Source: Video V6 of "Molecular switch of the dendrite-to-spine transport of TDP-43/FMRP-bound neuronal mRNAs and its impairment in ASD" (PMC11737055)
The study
The authors culture primary hippocampal neurons from mouse (FVB) embryos and use live imaging, staining and biochemistry to study how mRNAs bound by the RNA-binding protein TDP-43 behave in dendrites and spines, and how phosphorylation of another RNA-binding protein, FMRP, bears on this.

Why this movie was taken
It appears to belong to a pair (V6 and V7) made for experiments with CX-4945, an inhibitor of the kinase CK2. Whether this file is the mock control or the CX-4945-treated neuron is not certain. Red: RFP-tagged TDP-43, introduced by transfection. White: endogenous Rac1 mRNA, detected with a Cy5 molecular beacon. Solid white outlines mark the dendrite and spine boundaries, which the authors generally take from DIC images; thin coloured lines are probably granule tracks. Single panel, spinning-disc confocal. The printed clock runs from 0:00 to 2:06 (min:s), with frames apparently about 3 s apart. Scale bar 2 µm.

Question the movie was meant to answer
Where do granules containing TDP-43 and Rac1 mRNA move, if at all, relative to the dendrite and its spines?

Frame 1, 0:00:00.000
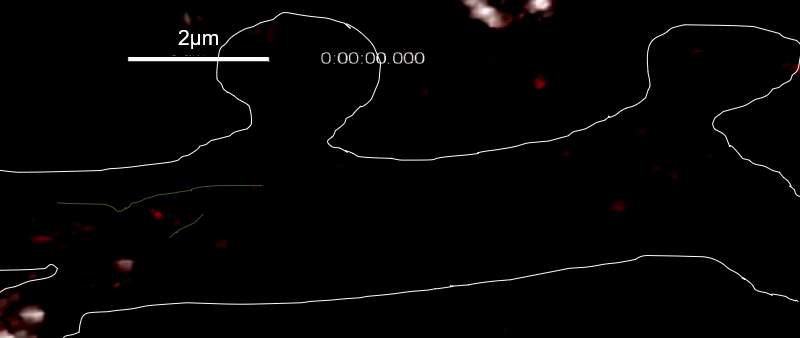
This is a stretch of hippocampal dendrite whose shaft, about 2 µm across, carries two broad-headed protrusions outlined as spines. Spines receive most excitatory synapses. Neurons supply them partly by packing mRNAs with RNA-binding proteins into granules, moving these along dendritic microtubules with kinesin and dynein, and translating the mRNA locally. Rac1 is a fitting cargo: the GTPase it encodes drives the actin remodelling that shapes spines. TDP-43 binds such mRNAs, and FMRP, whose phosphorylation by CK2 is known from other work to favour translational repression, may influence how they travel or are held. The movie asks where granules containing TDP-43 and Rac1 mRNA go, though whether CK2 is inhibited here is uncertain.

At the start, TDP-43 is concentrated in discrete puncta, mostly at one end of the shaft and in what seems to be a branch leaving it. Rac1 mRNA accompanies TDP-43 in only a few of these, notably one compact granule in the shaft and a brighter cluster in the branch; the other puncta show TDP-43 with little detectable beacon. The spine heads hold only faint TDP-43 and no clear Rac1 mRNA. The bright double-positive material outside the outlines probably belongs to another process or debris. Motion cannot be judged yet; the drawn paths near one spine's base suggest travel along the shaft.

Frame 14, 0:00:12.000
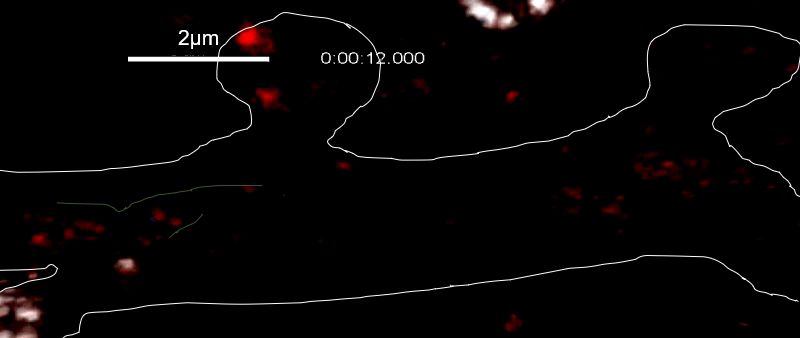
TDP-43 is now plainly present inside the first spine. Two accumulations, one near the neck and one toward the tip, stand out by 6 s and persist at 12 s. The tip one brightens and shifts about 0.3 µm toward the spine's edge, while the one near the neck spreads slightly but stays put. Neither carries detectable Rac1 mRNA, so the TDP-43 here is probably free of this cargo, perhaps bound to other mRNAs.

How it arrived is unclear, because no granule is seen crossing the neck. TDP-43 puncta also become more visible along the shaft below the second spine and outside the outlines, so a small focus change probably contributes, rather than delivery alone.

The compact TDP-43/Rac1 granule in the shaft, by contrast, keeps its place, and the double-positive cluster stays in the branch. This shows no directed transport over 12 s and would fit a docked or paused granule. A faint TDP-43 punctum now sits near the end of the longer drawn path, with little net movement so far.

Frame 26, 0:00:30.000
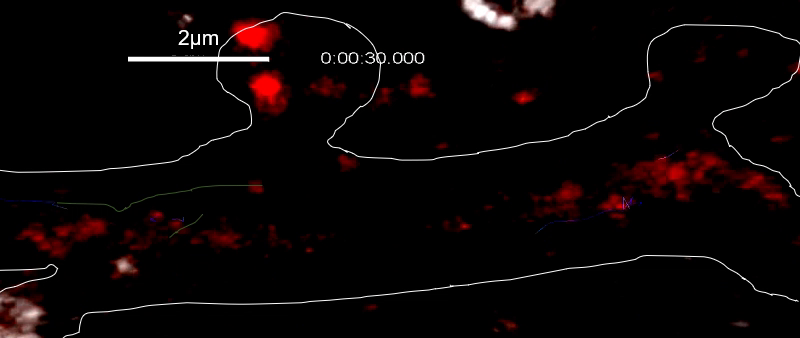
TDP-43 stays confined in the spine and shaft instead of visibly moving between them. The two accumulations in the first spine wobble by about 0.1 to 0.3 µm without leaving their sites, several times more than the compact shaft granule, so the dendrite itself is not shaking. The tip one dips inward at 15 s and returns by 18 s, so the outward shift I noted earlier is better read as confined jitter, as expected of a tethered or crowded granule.

TDP-43 also brightens several-fold almost everywhere at once: in this spine, in the scattered puncta below the second spine, which merge into a nearly continuous band, and at sites outside the outlines. A rise shared by unconnected places fits changing focus, detection or display better than delivery, though local clustering in the band remains possible, and no granules are seen streaming in. New drawn paths there, about 1 µm or less, suggest short moves along the shaft, but I cannot follow one granule along them.

Rac1 mRNA remains undetectable in the spine and the band, while the compact double-positive granule stays put, strengthening the case that it is docked or paused.

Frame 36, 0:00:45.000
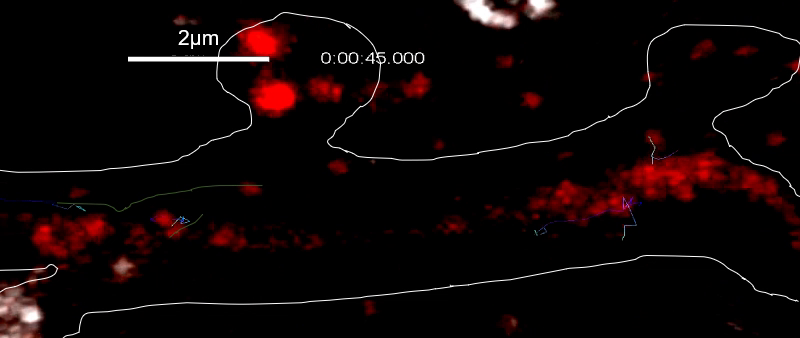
The TDP-43 granules mostly jiggle in place, as expected of assemblies that are tethered, crowded or between motor-driven runs. In the first spine, the accumulation near the neck enlarges, most clearly from 36 to 39 s, yet both main accumulations end only 0.15 to 0.2 µm from their 30 s positions. The neighbouring weaker patch also strengthens, but no granule crosses the neck, and other sites are brightening too, so improving detection or focus explains this at least as well as local gathering.

A new faint TDP-43 punctum stands out at 33 s in the shaft, beside the end of the longer drawn path that lies farther from this spine. It hovers within about 0.2 µm to 45 s and shows no detectable Rac1 mRNA. The puncta at this spine's base also stay in the shaft. A punctum becomes clearer at the second spine's base, but it was already there before the drawn path reached it, so that path does not establish movement toward the spine. The growing zigzag paths fit confined motion or mismatched spots, weakening my earlier reading of short moves along the shaft.

Rac1 mRNA still stays with TDP-43 in the stationary shaft granule, with none clearly detectable in either spine.

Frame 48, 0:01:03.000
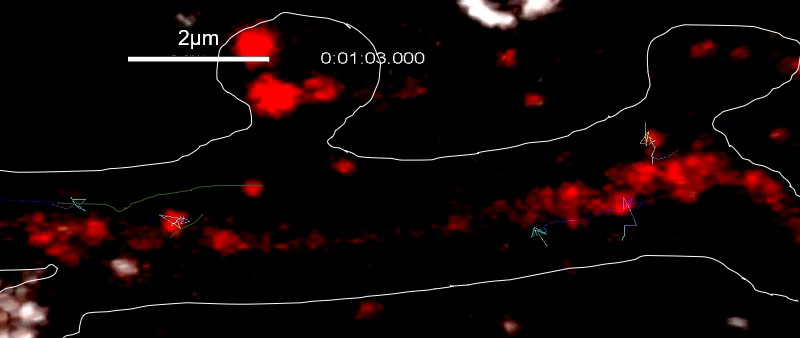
TDP-43 in the first spine still moves only within its own neighbourhood. The tip and neck accumulations approach each other at 48 s, separate by 57 s, then draw closer again, with their spacing varying between about 0.6 and 0.9 µm. Because they shift in opposite directions, whole-field drift alone cannot explain this; they probably jiggle independently in the spine's crowded, actin-rich interior.

The weaker neighbouring TDP-43 patch becomes more compact, and by 60 to 63 s a thin bridge of signal joins it to the neck accumulation. Their two peaks remain distinct, so this is contact or optical overlap, not established fusion. No granule is seen arriving from the shaft.

Rac1 mRNA is no longer confined to the compact shaft granule and the branch. A second double-positive punctum flashes at the lower edge of the band below the second spine at 48 to 51 s, then fades. The hovering TDP-43 punctum in the shaft comes and goes at its site and shows faint Rac1 signal at 1:00. Such brief sightings fit granules near the detection limit.

The puncta below the first spine flicker but hold their positions, and the one at the second spine's base brightens without entering it. The compact TDP-43/Rac1 granule moves less than about 0.1 µm overall. Staying put for a full minute favours anchoring or a long pause; in other hippocampal neurons about half of labelled mRNA granules stay still over one minute (PMC6639396).

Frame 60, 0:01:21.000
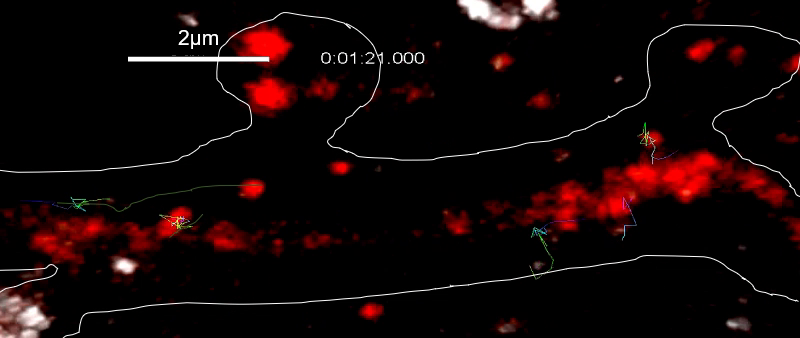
A TDP-43 punctum in the shaft appears to start moving toward the first spine. The faint one hovering beside the far end of the longer drawn path stays there until 1:15. At 1:18 a punctum lies about 0.3 µm nearer the spine, and by 1:21 it is about 0.5 µm along, with nothing left at the old site. It is faint, and a second fleck lies ahead of it at 1:18, so I cannot be sure it is one granule; a motor-driven run or a chance step would both fit.

TDP-43 in the first spine loosens rather than coalesces. The bridge from the neck accumulation to its weaker neighbour persists until about 1:12, is gone at 1:15, returns faintly at 1:18 and is open again at 1:21. The neighbour dims and the neck accumulation shrinks by about a third from 1:12 to 1:21, which argues against fusion; brief contact or shifting focus fits better. The puncta at the spine's base stay in the shaft.

A possible mobile Rac1 mRNA granule appears below the TDP-43 band. A faint punctum with both signals is clearest near the shaft's far margin at 1:15 and is weakly visible again at 1:21, slightly displaced. Its drawn path leads away from the spines, but the punctum is too intermittent for me to confirm one travelling granule.

The compact TDP-43/Rac1 granule remains in place, so anchoring or a long pause is still favoured. Neither spine shows clear Rac1 mRNA entry.

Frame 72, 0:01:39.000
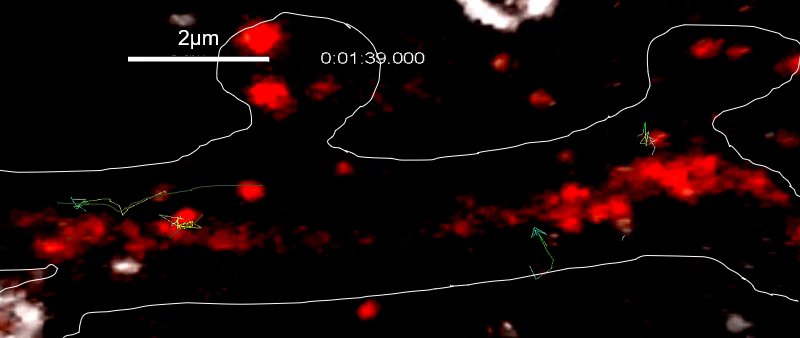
The dendrite now shows its best candidate for directed transport: the faint TDP-43 punctum that had begun to move continues toward the first spine's base. It nearly pauses from 1:24 to 1:30, then covers about 0.5 to 0.6 µm by 1:36 and slows by 1:39. Neighbouring TDP-43 puncta hold still, so field drift cannot explain this. The average of roughly 0.1 µm/s is slow: labelled mRNA granules in other hippocampal dendrites run at about 3 µm/s (PMC6639396). A brief run between pauses, averaged over frames 3 s apart, would fit; two forward steps make diffusion less likely without excluding it. It has not reached the spine, and its Rac1 mRNA content is unclear.

The stationary TDP-43 punctum beneath the first spine shows a spot of Rac1 mRNA at 1:33 only, so it may hold this mRNA below or near the detection limit.

Beneath the second spine, the lower edge of the TDP-43 band again carries a small punctum with TDP-43 and Rac1 mRNA, clear from about 1:24 to 1:33 and still visible at 1:39. It lies at nearly the same site as the one that flashed at 0:48 to 0:51, so it is probably a resident granule coming in and out of detection. The weaker one near the far margin reappears only intermittently, so the direction away from the spines that I read from its path is unsupported.

The compact TDP-43/Rac1 granule stays put, and the first spine's accumulations still only jitter.

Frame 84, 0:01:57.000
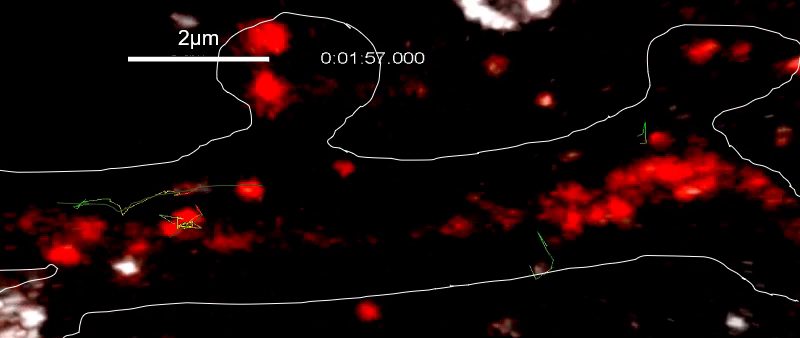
The TDP-43 punctum I had as the best candidate for transport pauses, then resumes in the same direction, toward the first spine's base. It holds nearly still from 1:39 to 1:48, creeps about 0.1 µm by 1:54, and at 1:57 is smeared along the shaft with Rac1 mRNA signal at its leading end. Rac1 mRNA first becomes clear in it at 1:42, during the pause, and shows again at 1:54, so this is probably a Rac1-carrying granule whose faint cargo is not always detected. Neighbouring puncta stay put. Repeated advance in one direction after a pause strengthens the case for a motor-driven run, although a second granule overlapping it remains possible. The smear and offset would fit a granule moving while its two signals were being captured. It is still in the shaft.

Rac1 mRNA also flickers elsewhere. The stationary TDP-43 punctum ahead of the mobile one shows a clear spot of it at 1:45, as it did at 1:33, and parts of the TDP-43 band do so at 1:42, 1:54 and 1:57. Single-frame spots like these suggest small amounts near the detection limit.

Below the second spine, the double-positive punctum holds its place until 1:54 and is not detectable at 1:57, so it may have moved or left focus. The compact TDP-43/Rac1 granule remains docked or paused. The first spine's neck accumulation changes shape without leaving, and neither spine shows clear Rac1 mRNA.

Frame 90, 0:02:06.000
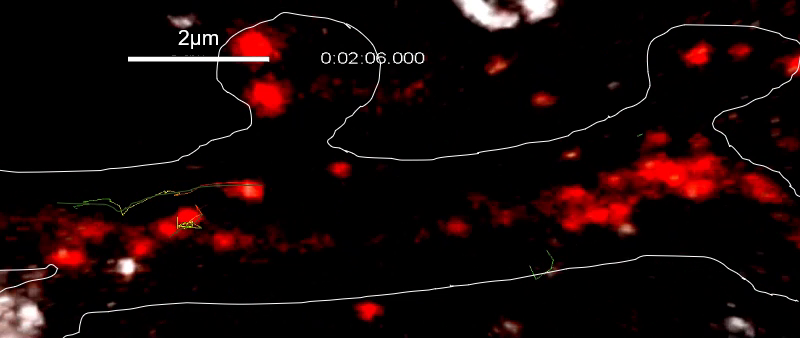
The mobile granule completes its latest run and meets a stationary TDP-43 punctum beneath the first spine. At 2:00 it is compact and carries both TDP-43 and Rac1 mRNA, about 0.5 µm from that punctum. By 2:03 it has closed to about 0.2 µm (roughly 0.1 µm/s), and by 2:06 the two form one elongated body with Rac1 signal. That signal cannot all be credited to the newcomer, because the stationary punctum had shown brief Rac1 spots at 1:33 and 1:45, before contact. Since 1:15 the granule has advanced about 2.3 µm in three runs, with no clear reversal, while neighbours hold; this favours motor-driven transport along the shaft, and unbiased diffusion would rarely look like this. The meeting may be docking, fusion or optical overlap; the movie ends too soon to tell.

Rac1 mRNA has thus come closer to this spine's base but has not visibly entered its neck. At 2:03 a faint spot of Rac1 signal appears in the first spine's tip accumulation and another in a TDP-43 punctum of the second spine's head; the first is gone and the second much weaker by 2:06, so neither shows lasting delivery. The first spine's TDP-43 accumulations still jitter, and the compact shaft granule remains anchored or paused. Below the second spine, a double-positive punctum is clear again at 2:03, so its earlier loss was probably focus rather than departure.

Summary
Dendrites supply spines partly through mRNAs packed with RNA-binding proteins, which alternate between anchoring and transport. Here most TDP-43 granules stay put, and only a minority carry detectable Rac1 mRNA. From 0:00 to 2:06, a compact granule with both signals remains in the shaft within about 0.1 µm, as if anchored or paused. Two TDP-43 accumulations in the first spine, plain from about 0:06, jitter by 0.1 to 0.3 µm without lasting Rac1 mRNA. A weaker patch beside them bridges to the neck accumulation around 1:03, then separates and fades. Below the second spine, TDP-43 forms a persistent band by 0:30. Both signals brighten over the movie, inside and outside the dendrite, and a companion movie also brightens after an early dip. Brightening alone therefore cannot be read as accumulation, and later Rac1 sightings partly reflect easier detection.

The main exception is a faint TDP-43 punctum that hovers in the shaft from 0:33, then from about 1:15 advances toward the first spine's base in three runs of roughly 0.1 µm/s separated by pauses. Rac1 mRNA is clear in it from 1:42, and by 2:06 it meets a stationary TDP-43 punctum beneath the spine.

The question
The movie answers the question partly. One TDP-43 granule travels about 2.3 µm along the shaft toward the first spine's base, carrying Rac1 mRNA detectably from 1:42. The frames from 1:30 to 1:39 and 1:54 to 2:06 show this best; the first step, at 1:15 to 1:21, is fainter. It does not enter the neck. Other double-positive granules stay in the shaft or are seen too intermittently to follow. TDP-43 is present in both spine heads, clearly by 1:03, but I saw no granule cross a neck, and Rac1 mRNA appears in the heads only as brief spots. Three forward runs without a clear reversal favour motor transport over diffusion, but this is one granule. In the companion movie, a small granule with both signals creeps along the shaft and lies inside a spine by the end, so entry can be seen with these labels. Because the treatment of each movie is uncertain, the contrast cannot show an effect of CK2 inhibition.

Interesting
The mobile granule meets a TDP-43 punctum that was already stationary beneath the first spine. That punctum could be a docking site where cargo is handed over or captured. It showed brief Rac1 signal at 1:33 and 1:45, before the meeting, so it may already have held this mRNA. Confidence is low, because this is one encounter at the movie's end. Longer, faster imaging with two-colour photoconversion of TDP-43 could separate docking, fusion and overlap.

The weaker TDP-43 patch in the first spine peaks around 0:55 to 1:03 and has mostly faded by 1:24, while TDP-43 brightens elsewhere. It may disperse as a looser assembly. The fading is real, but the neck accumulation beside it shrinks by about a third in the same period, and display saturation hides smaller changes in the bright ones, so a local focus shift is a strong alternative. Z-stacks would test focus, and FRAP would compare exchange rates.

TDP-43 persists as a band below the second spine with little Rac1 mRNA beyond brief spots. It could be a local reservoir, perhaps holding other mRNAs or associated with organelles. Its persistence is fairly certain; its role is a guess. Multiplexed single-molecule FISH, organelle markers and expression-level controls, including endogenous TDP-43 staining, would test this.

